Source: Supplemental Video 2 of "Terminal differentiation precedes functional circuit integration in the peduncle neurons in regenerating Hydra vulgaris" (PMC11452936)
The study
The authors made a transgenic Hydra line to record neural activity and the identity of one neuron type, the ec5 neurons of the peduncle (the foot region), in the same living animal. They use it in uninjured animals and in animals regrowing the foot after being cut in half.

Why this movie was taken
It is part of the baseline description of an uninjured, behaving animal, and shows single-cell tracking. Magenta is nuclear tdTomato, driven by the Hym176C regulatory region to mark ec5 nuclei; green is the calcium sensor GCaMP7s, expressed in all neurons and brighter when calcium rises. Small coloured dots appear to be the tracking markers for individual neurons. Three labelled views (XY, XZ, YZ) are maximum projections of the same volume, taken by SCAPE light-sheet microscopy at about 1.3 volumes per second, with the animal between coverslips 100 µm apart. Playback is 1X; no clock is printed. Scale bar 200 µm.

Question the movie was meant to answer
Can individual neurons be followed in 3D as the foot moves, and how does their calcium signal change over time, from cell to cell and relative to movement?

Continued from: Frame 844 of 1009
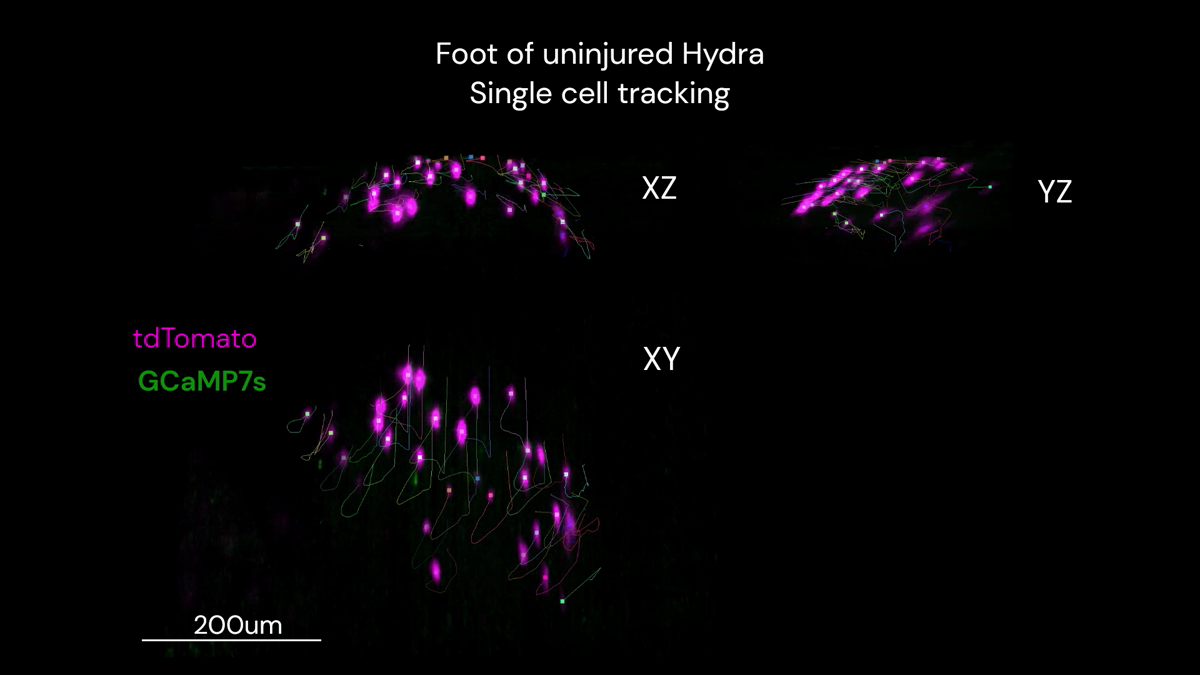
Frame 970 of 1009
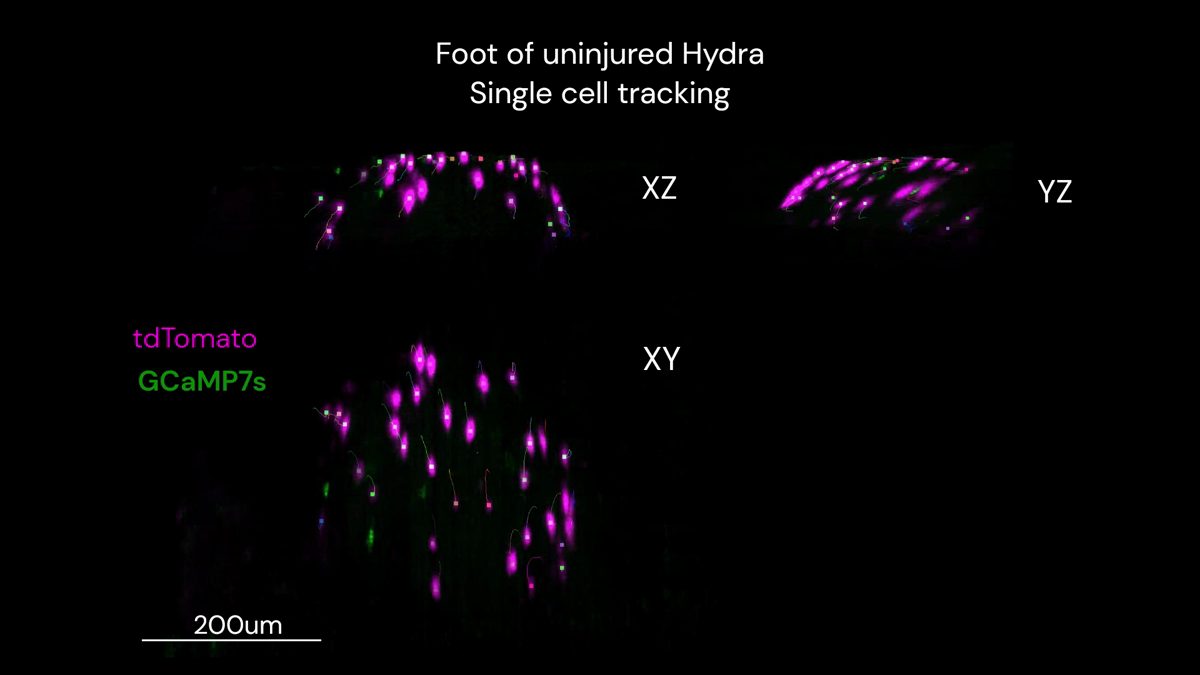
The foot finishes re-extending, then its tissue slips back without any burst from the ec5 circuit. Ec5 nuclei at the leading edge and in mid-foot first advance about 25–35 µm, in a decelerating run that fits passive recoil running down. Mid-foot cells turn back slightly before the edge and retreat about 30 µm, as does the rearmost midline cell, while the edge loses only about 15 µm. The edge-to-rear span therefore ends about 15% longer, the opposite of the burst contractions. Nuclei on one flank shift about 15–20 µm inward while the other hardly moves. The foot is probably being drawn out from behind, by muscle beyond the mapped cells, and the slip slows by the end.

GCaMP7s stays low across the ec5 cells. Two tdTomato-negative cells near the indrawn flank brighten late, one flickering first, consistent with independent firing. Both earlier quiet slides preceded a burst, so this may be a pre-burst state, but two cases do not establish that.

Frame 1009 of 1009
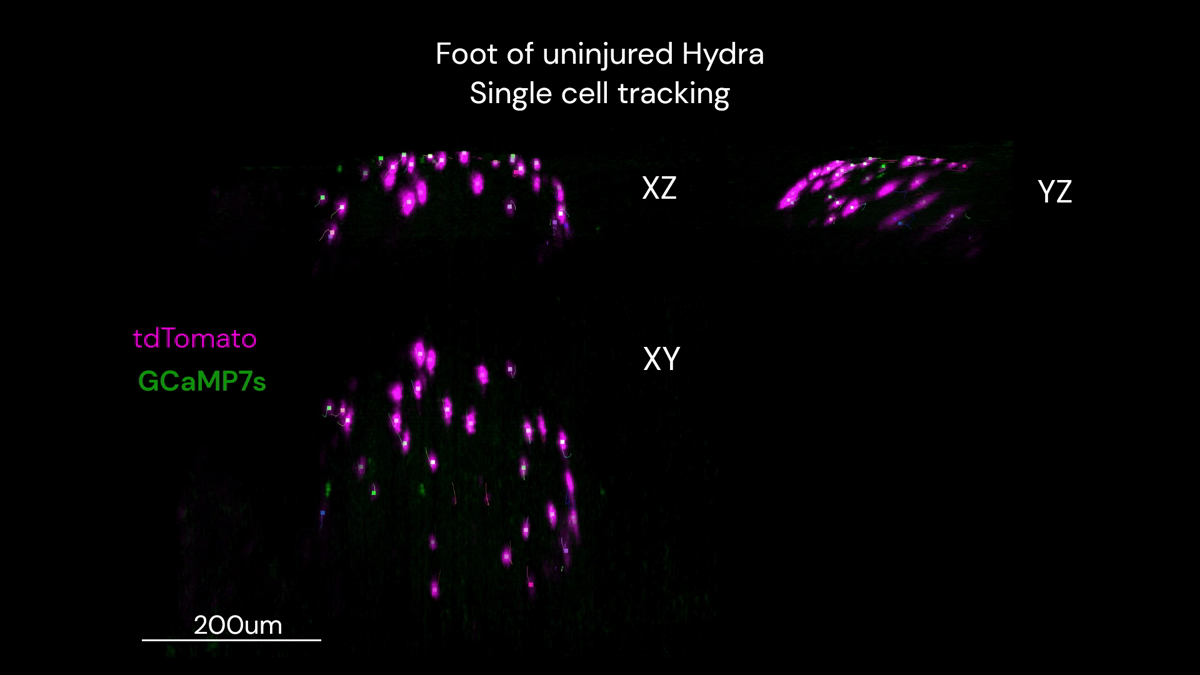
The foot stops slipping and starts to re-extend slowly and unevenly, while its ec5 circuit stays quiet. Ec5 nuclei on one flank advance steadily by about 10–17 µm, those in mid-foot and at the leading edge mostly 6–10 µm, and the opposite flank about 5 µm. The rearmost midline cell hardly moves. The faster flank is probably lengthening more, or the foot is bending slightly, through uneven longitudinal muscle tone or pull from the body.

This slide ends in extension, not a burst, which weakens my suggestion that quiet slides mark a pre-burst state.

GCaMP7s rises in no shared set of ec5 cells. The brightest tdTomato-negative cell near the slower flank goes dark early, while two others still glow, including one in mid-foot, so these neurons do not change together and none is clearly tied to the reversal. Two midline tracks without visible tdTomato end, and some flank markers vanish, so tracking remains good for bright nuclei but incomplete for dim or deep ones.

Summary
The Hydra foot is a fluid-filled muscular tube. From other work, ec5 neurons fire together in contraction bursts, and longitudinal contraction follows (PMC8144215). The tissue carried the tdTomato-marked ec5 nuclei, so their spacing reported its deformation.

Three contractions appeared (times as frame numbers; each volume lasts three frames, about 0.8 s). The movie opened with calcium high and falling. A slow, regional rise brought a slow contraction after frame 22, and the foot re-extended as the signal faded by 112. Quiet extension continued to 274, then a quiet backward slide to 334. An abrupt foot-wide jump at 337 began a train of pulses at about 349, 370, 382, 394, 403, 415 and 433, which pulled the foot back in steps; the signal then collapsed and the foot extended from about 460. Extension reached a plateau and became another slide by 664–760. A single jump at 763 pulled the foot back over two volumes and decayed by 796, with re-extension by 844. The last slide, by 970, gave way to slow extension without a burst.

Strong contraction therefore accompanied net-wide calcium, while most lengthening followed its loss, probably through elastic recoil, circular endodermal fibres or both.

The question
Largely answered for the bright cells. Ec5 nuclei can be followed in 3D through displacements of 50–100 µm, including abrupt pulls (337–340, 763–766). Dim, deep or crowded flank cells lose markers, and straight track jumps suggest identity errors (760, 844).

Calcium rises together in several ec5 cells and the diffuse net, in about half the tracked cells at 337, and is low during most extension (166, 274, 538). At 337 and 763 calcium and shortening fall in the same volume. In later pulses (382, 403, 415) calcium jumps while the tissue is still or advancing, and the backward step comes in the next volume, so calcium leads there. Timing between cells remains unclear, because projections mix neighbours and volumes are slow. The movie cannot show that ec5 firing causes the contraction.

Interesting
1. A pulse train that ratchets the foot. From 349 to 433 pulses came about every 2–5 s. Most were followed by a backward step, but the one at 370 only halted extension and the last, at 433, moved the tissue about 4 µm. The pulses are clear; a muscle already fully shortened, or opposed by the body, is a guess. Test: image ec5 and ectodermal muscle calcium together, faster than 10 Hz.

2. Movement without a visible burst. The foot slid backward while ec5 calcium stayed low (274–334, 664–760, 892–970). Body-column muscle may pull it. The slides are clear, their cause uncertain. Test: image the whole animal with muscle and neuronal calcium sensors.

3. Separate activity in tdTomato-negative cells. Individual cells glowed while ec5 cells were quiet, including one in mid-foot around 664 that faded by about 690. They probably belong to other circuits; ec3 and en1 neurons form the non-burst nets of ectoderm and endoderm (PMC10942621). I am fairly confident they are not synchronous with ec5, but not of their identity or role, and dim tdTomato could hide an ec5 cell. Test: label other neuron types, then ablate them.

